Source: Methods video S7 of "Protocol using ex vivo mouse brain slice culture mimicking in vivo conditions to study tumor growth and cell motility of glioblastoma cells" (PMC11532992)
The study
A methods paper. The authors cut fresh mouse brains into 400 µm coronal slices, culture them on transwell membranes (up to two slices per chamber), inject about 20,000-50,000 fluorescent human glioblastoma cells in 1 µL of extracellular matrix gel into the cortex, and image them for up to 7-10 days.

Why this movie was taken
It illustrates the whole-population measurement, in which the area occupied by all injected cells is outlined, as opposed to tracking single cells. Green is GFP, stably expressed by the tumour cells; brain tissue also has green autofluorescence. Single green-channel view, centred on the injected-cell region, from an IncuCyte live-cell imager. The protocol uses a 4x objective and one image every 2 h, but this movie's interval, culture day, exact cell line and any treatment are not stated. No clock or scale bar is visible in the frames supplied.

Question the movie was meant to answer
How, if at all, does the area occupied by the GFP-positive cells in the slice change over time?

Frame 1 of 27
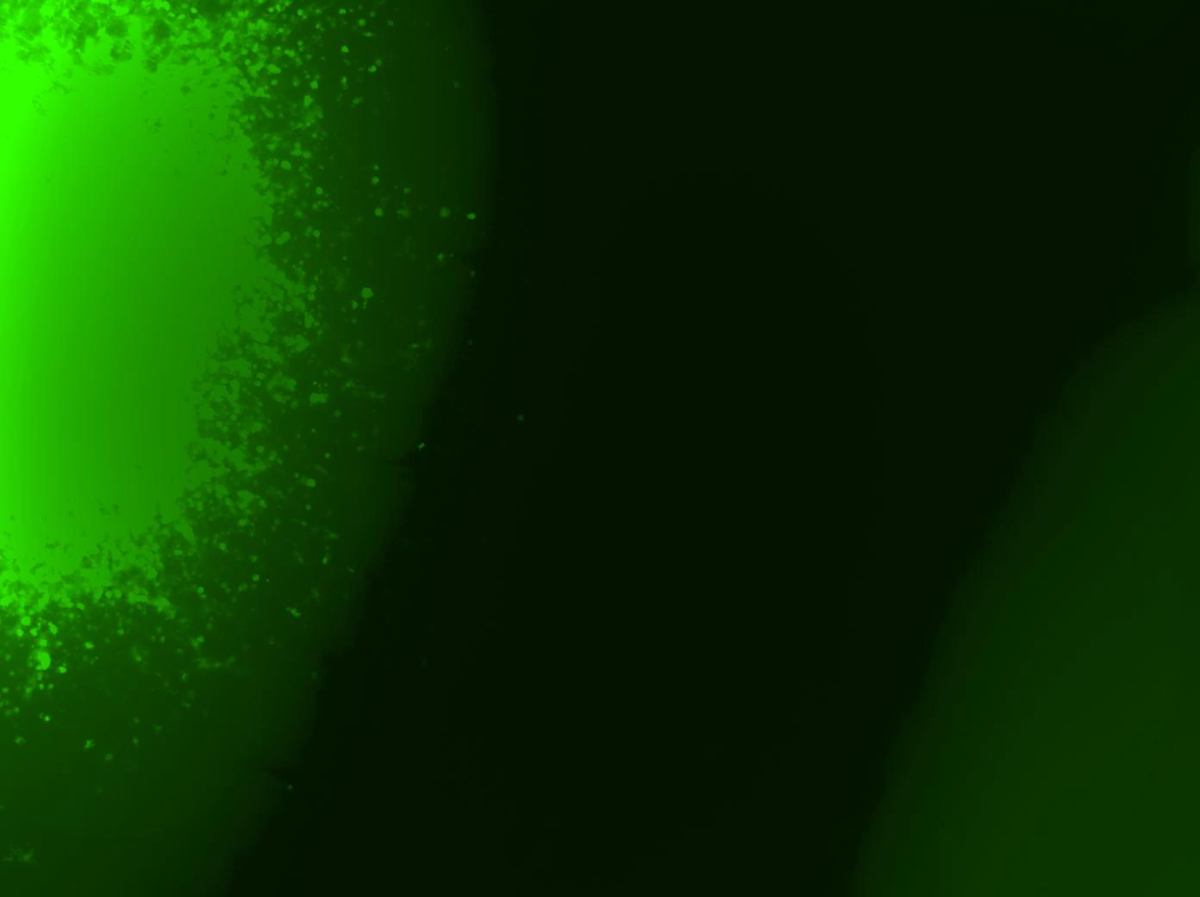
Human glioblastoma cells stably expressing GFP sit as a dense graft in a living mouse brain slice, which is fed through the membrane beneath it while its upper face meets air. Slices like this keep neurons, glia, vessels and matrix largely in place, and in other work glioblastoma cells invade such tissue by extending a leading process and squeezing along fibres and vessel walls, alternating with division. The movie asks whether the area the whole population holds grows through migration and proliferation, stays level, or shrinks through death or compaction.

At the start the population already has a core and a fringe. In the core, cells are packed or stacked so densely that GFP merges into a continuous sheet; the signal there looks clipped, so its interior says little about cell number. Around it, clusters give way to single, mostly rounded cells, thinning toward the slice margin, with a rare speck beyond it. This scatter could be early invasion, or simply cells spread by the injection and its gel; one frame cannot separate them. The faint glow of the host tissue, and of what is probably a second slice across the bare gap, fits autofluorescence, since no distinct tumour cells appear in that second piece.

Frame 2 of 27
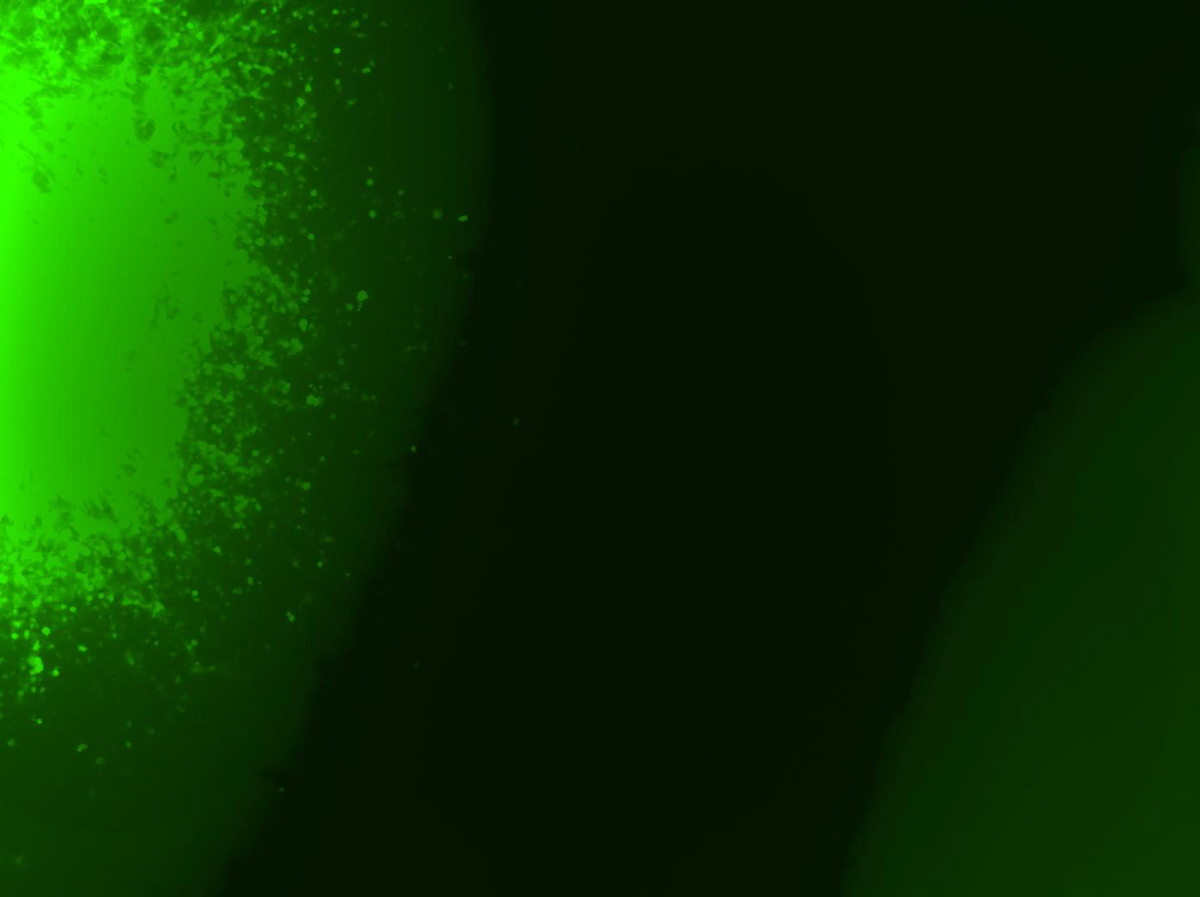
The graft's core appears to open up over this interval, while its fringe cells stay where they were. Irregular, partly streaked gaps now interrupt the sheet of merged GFP along its upper and lower borders and, in smaller numbers, deeper inside, so that about a quarter of the merged area breaks into clumps and single cells.

So large a change in one interval is unlikely to be mainly cell behaviour. Fine detail sharpens throughout, and the glow of the host tissue below the graft weakens slightly as well, which fits a better focal plane letting dim spots drop out of the clipped range. Cells may also be clumping or pulling apart as they attach to matrix, but the gaps do not show death or a smaller population.

In the fringe, recognisable outlying cells, including the large round one and its small neighbours, keep nearly the same spacing. They shift slightly together with both tissue pieces, which is drift rather than migration. Invasion into the surrounding tissue is therefore not yet evident.

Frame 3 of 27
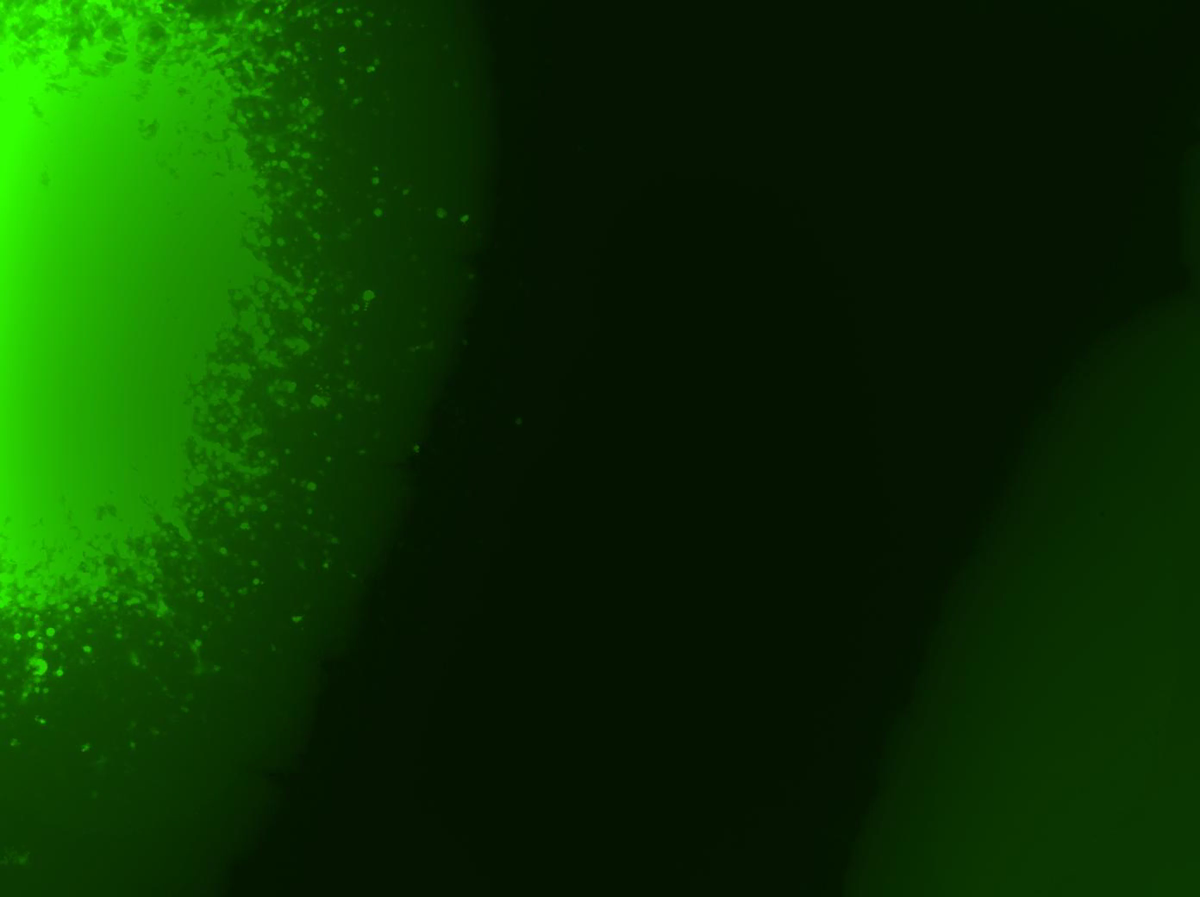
The graft's core closes up again: most of the gaps that opened inside the sheet have filled, leaving small remnants along its upper and lower borders. Reversal over one interval argues against lasting cell loss as the cause of those gaps. The host tissue's own glow also returns to its starting level and fine detail softens slightly, so a focus change that pushes dim spots back into the clipped range is the likeliest explanation. Some spreading or movement of cells back over the gaps is possible, but filling cannot be read as growth.

At the outer border, the sheet's edge shifts outward by about as much as the large round cell and its neighbours, which keep their arrangement. The slice's own margin shifts the same way, while the second slice barely moves, so the host tissue is probably settling or spreading slightly on its membrane and carrying the cells along. Relative to that tissue, the occupied area is nearly level, with no clear invasion by the fringe cells.

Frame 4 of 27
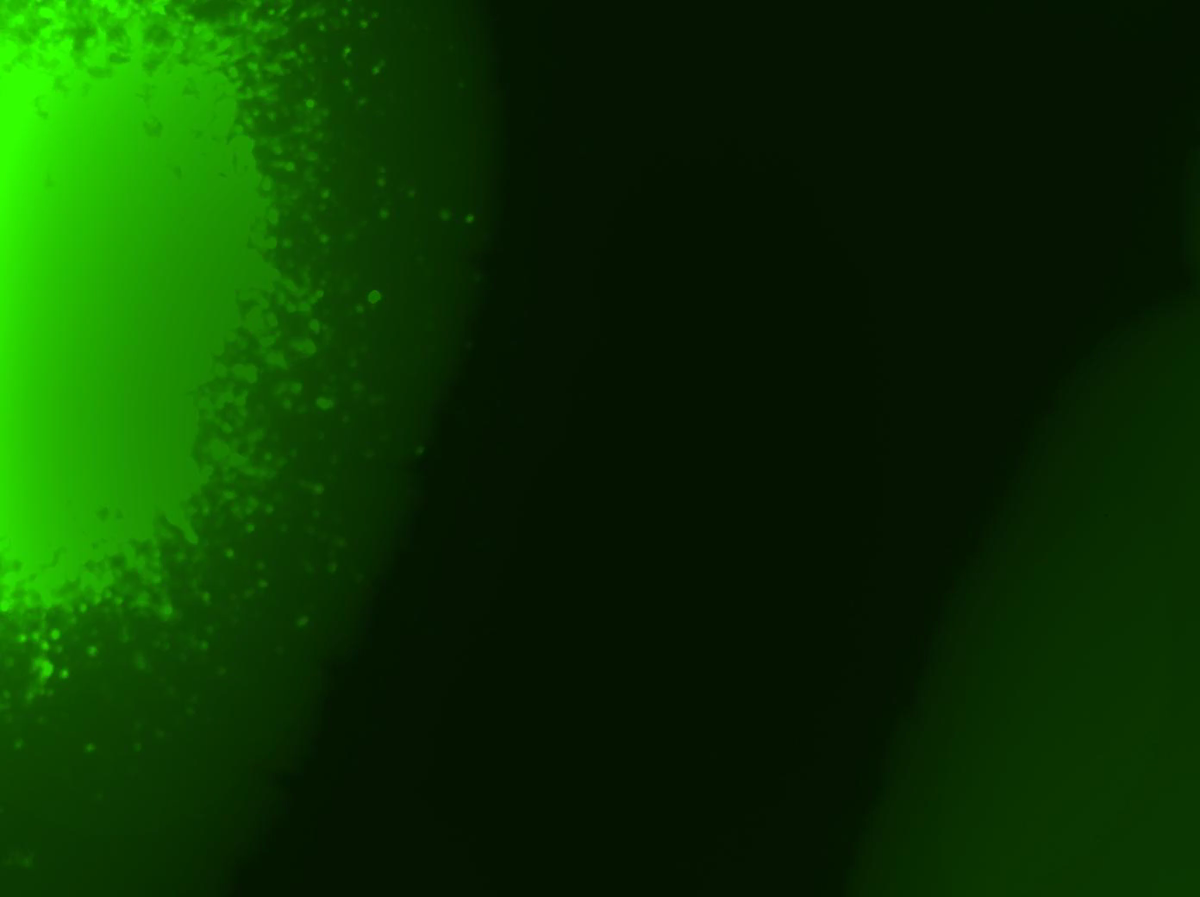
The tumour population still holds its ground, with no clear advance into the host tissue. The large round cell, the pair of cells near the slice margin and most of the sheet's edge keep their relative positions, moving together by a small step. The second slice now shifts in a similar direction, so this looks more like drift of the whole view than spreading of one slice. A short stretch of the sheet's upper outer edge moves slightly further, but by too little to call invasion.

Inside the graft, the remaining gaps shrink a little more, consistent with cells spreading or crowding back together. Yet many fringe cells blur and the finest specks disappear while the large round cell stays crisp. A change in focal plane across cells lying at different depths explains this better than simultaneous death, and the same blur could close small gaps. The apparent loss of tiny objects and filling of gaps therefore say little about cell number.

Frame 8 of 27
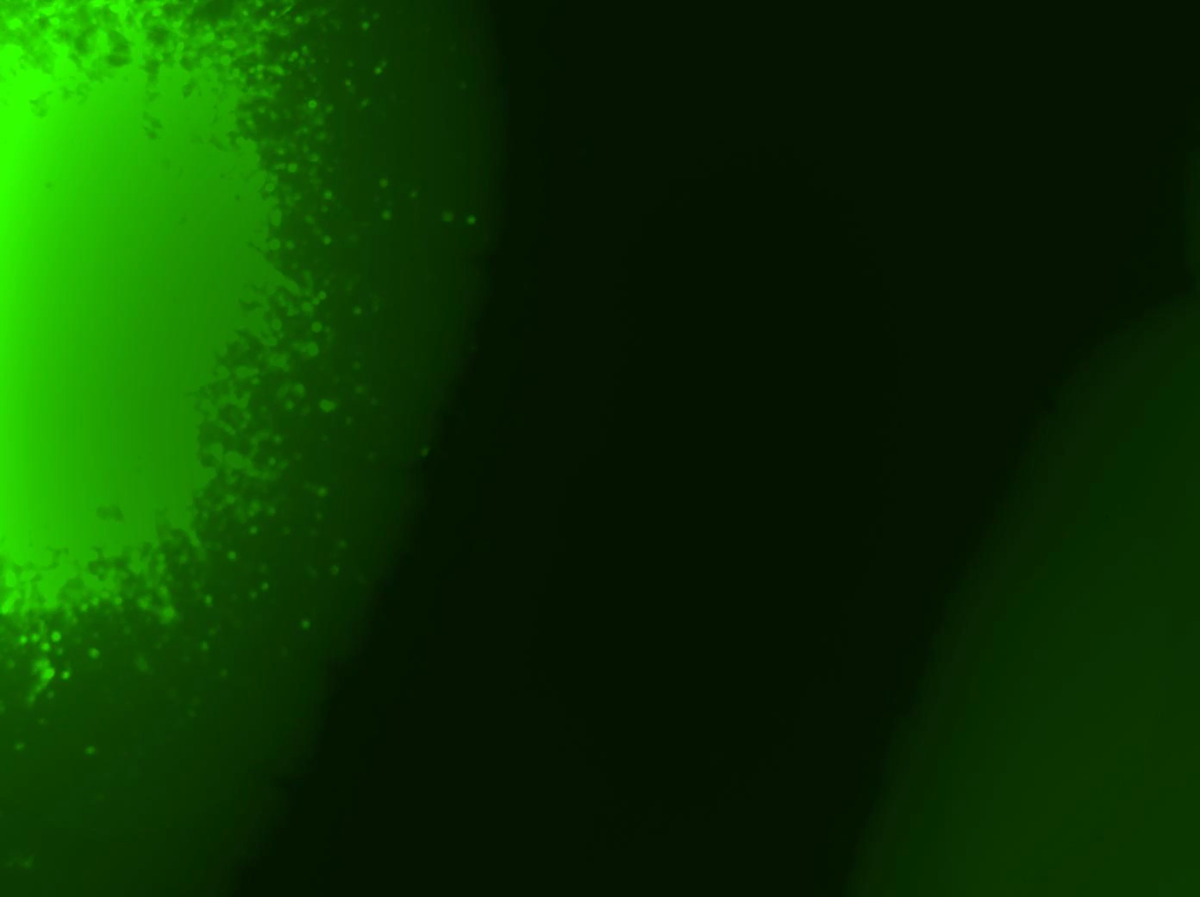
The population keeps its territory, but one outlying tumour cell, the large round one used as a landmark, breaks up. It stays round at first, then turns ragged with small fragments or short projections beside it, and in the next frame only a dim, hazy patch marks its place. Its small neighbour and the pair near the slice margin remain through the same blur, so defocus alone is a poor explanation. Death with membrane rupture and leakage of GFP is probable, since a residue stays on the spot rather than a cell moving away.

Elsewhere, many fine fringe cells reappear sharply and then blur again, supporting the earlier reading that most of their fading was focal. Not all come back, however: in the sharp views roughly a third of the cells and small clusters first seen in the outer host tissue are missing, while nearly all those close to the graft are still there. Loss of outlying cells has therefore probably begun, though some may lie out of focus.

Gaps reopen modestly along the core's upper and lower borders while its outer edge holds, apart from one small spur lengthening slightly. The outer edge of the dense graft has not changed measurably.

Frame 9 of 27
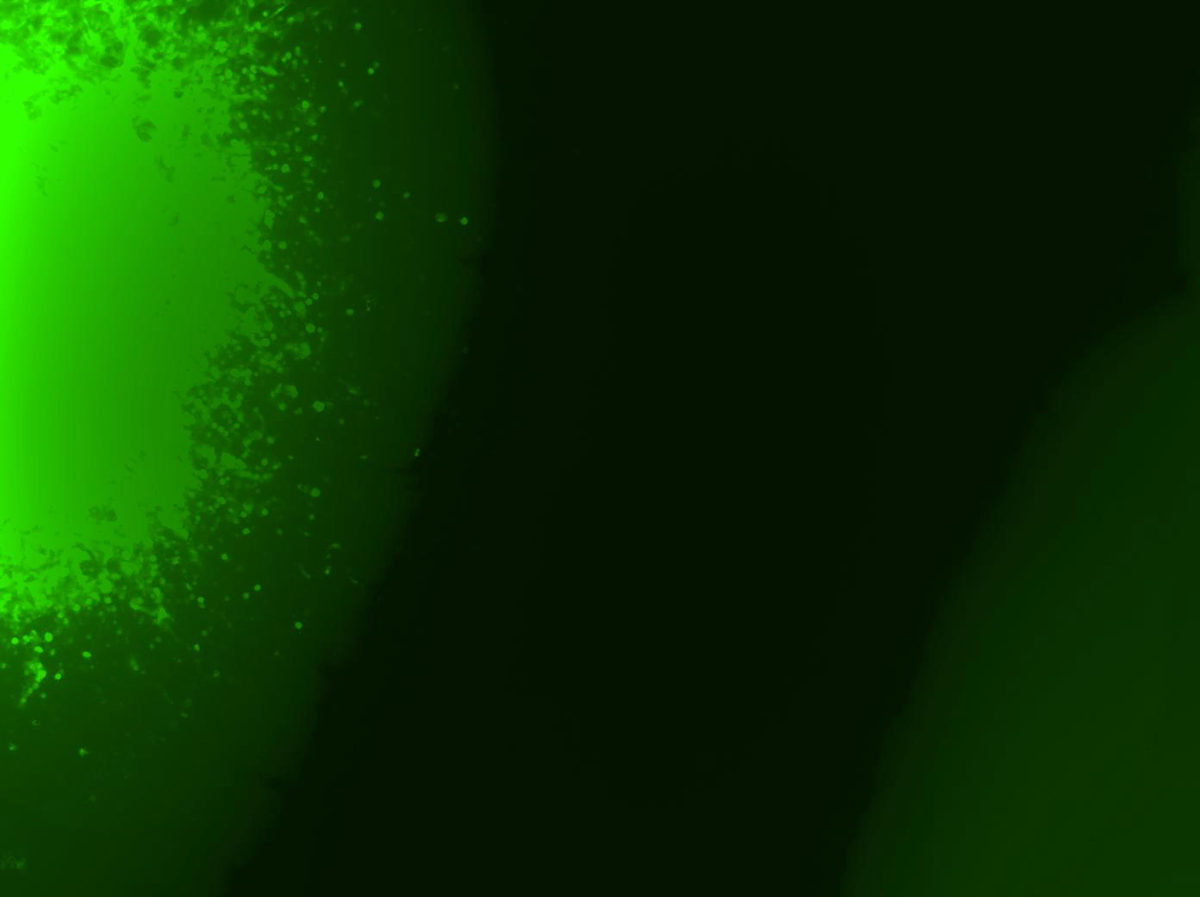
The tumour population keeps its footprint, and the sharper view shows that its fringe holds more than round cells. Where the large landmark cell broke up, the hazy patch resolves into a cluster of fine specks, which fits a dead cell's remains better than a cell that flattened or moved away.

Between the graft and the slice margin, a few faint, narrow, elongated profiles now stand out where there was only haze. One runs from the graft's lower outer corner toward a small round cell in the fringe. They could be cells extending processes along host fibres or vessels, as in glioblastoma invasion in other work, but they could equally be structures that were out of focus before. None can be followed moving outward yet.

The sheet's outer edge, the pair near the slice margin and most round fringe cells step back together with both slices, so this is drift rather than retraction of the graft. Many round cells keep their neighbours, which suggests little migration over this interval. Gaps along the core's upper and lower borders look more finely divided; sharper focus would reveal these by itself, so they are weak evidence for cell loss or dispersal.

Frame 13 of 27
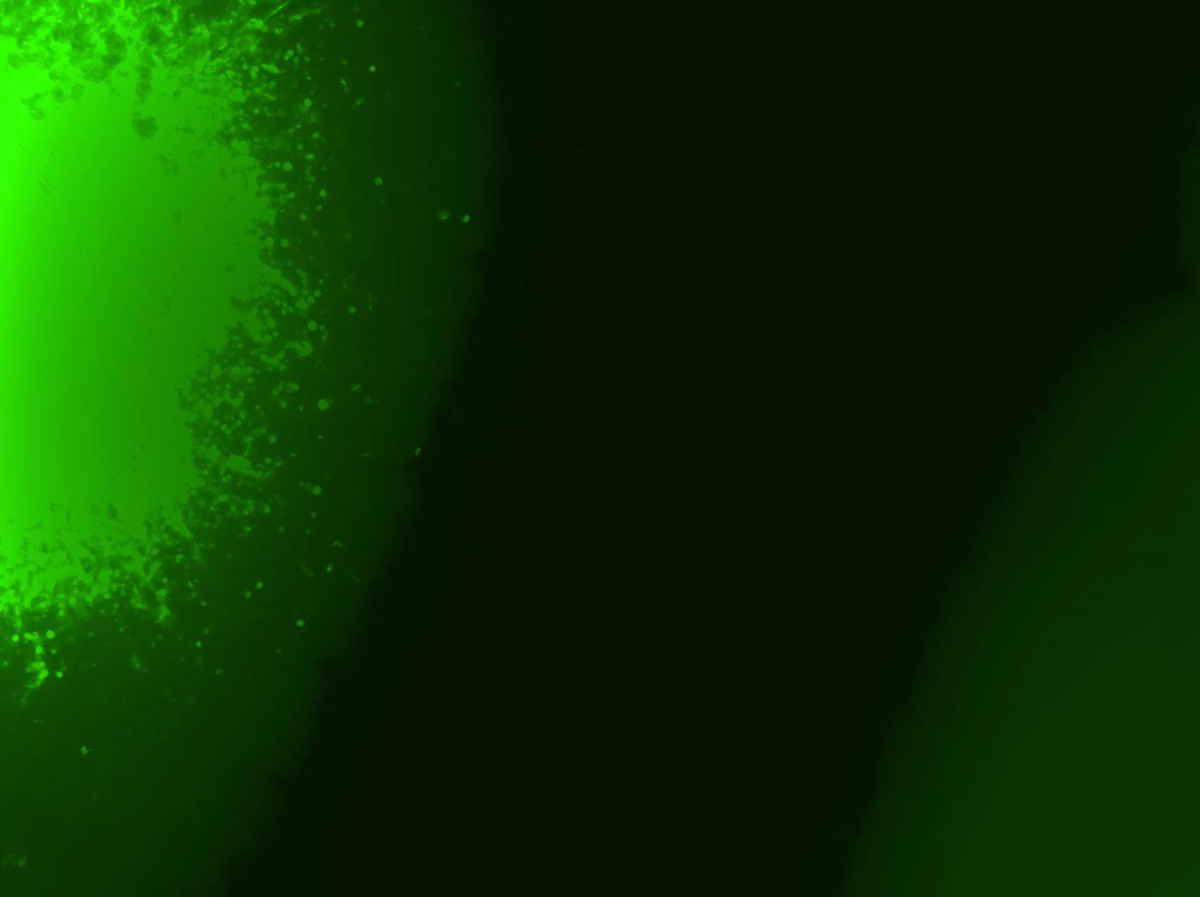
The tumour population is reorganising at its edges more than spreading, and it is losing a few isolated cells. At the graft's lower outer corner, the faint strand reaching the small round cell in the fringe persists through frames of similar sharpness, and beyond that cell a thin streak lengthens outward by roughly two cell widths. This is the first sign of protrusion that focus alone does not explain, probably a process following a host fibre or vessel. Along the upper border, narrow, roughly parallel profiles also stand out, though none can be followed advancing. The lower border becomes a finer meshwork as larger gaps break into smaller ones, while one gap inside the upper core grows.

Several small round cells disappear, including two between the graft and the pair near the slice margin and one below the graft. Nearby cells stay crisp, so death is plausible, but movement to another depth is not excluded. Most other fringe cells keep their neighbours and the sheet's outer edge moves little beyond drift, so the dense graft's footprint remains nearly level.

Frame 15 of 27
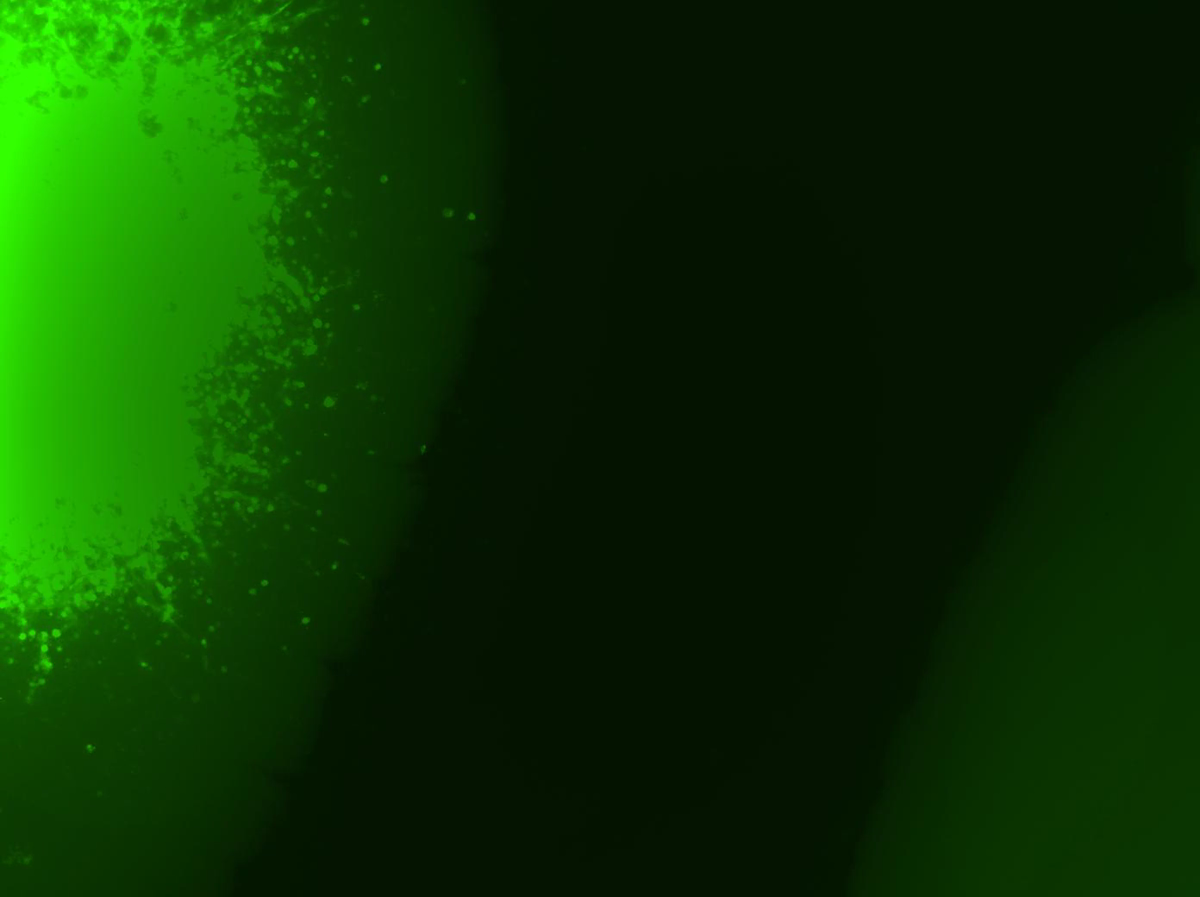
The tumour population keeps its occupied area while cells at its lower border rearrange and at least one more is probably lost. In the small cluster just below the graft, cells that were clumped now resolve as a short row of round cells with a beaded column hanging from it. A round cell beside that column first becomes a dim, ragged patch and then disappears. The large landmark cell turned ragged in much the same way, so rupture with GFP leakage is again plausible, though the cell may instead have flattened or moved deeper.

At the graft's lower outer corner, the thin strand and the streak beyond its round cell stay in place and still point outward; the focus has changed little, so they are lasting structures and probably processes in the host tissue. Midway along the outer edge, a faint line now links the fringe to a dim, diffuse cell just outside it.

The smoother patch in the inner fringe becomes grainy again, weakening my earlier suggestion of lasting crowding there. The pair near the slice margin and most fringe cells shift together with the tissue, so there is still no measurable invasion.

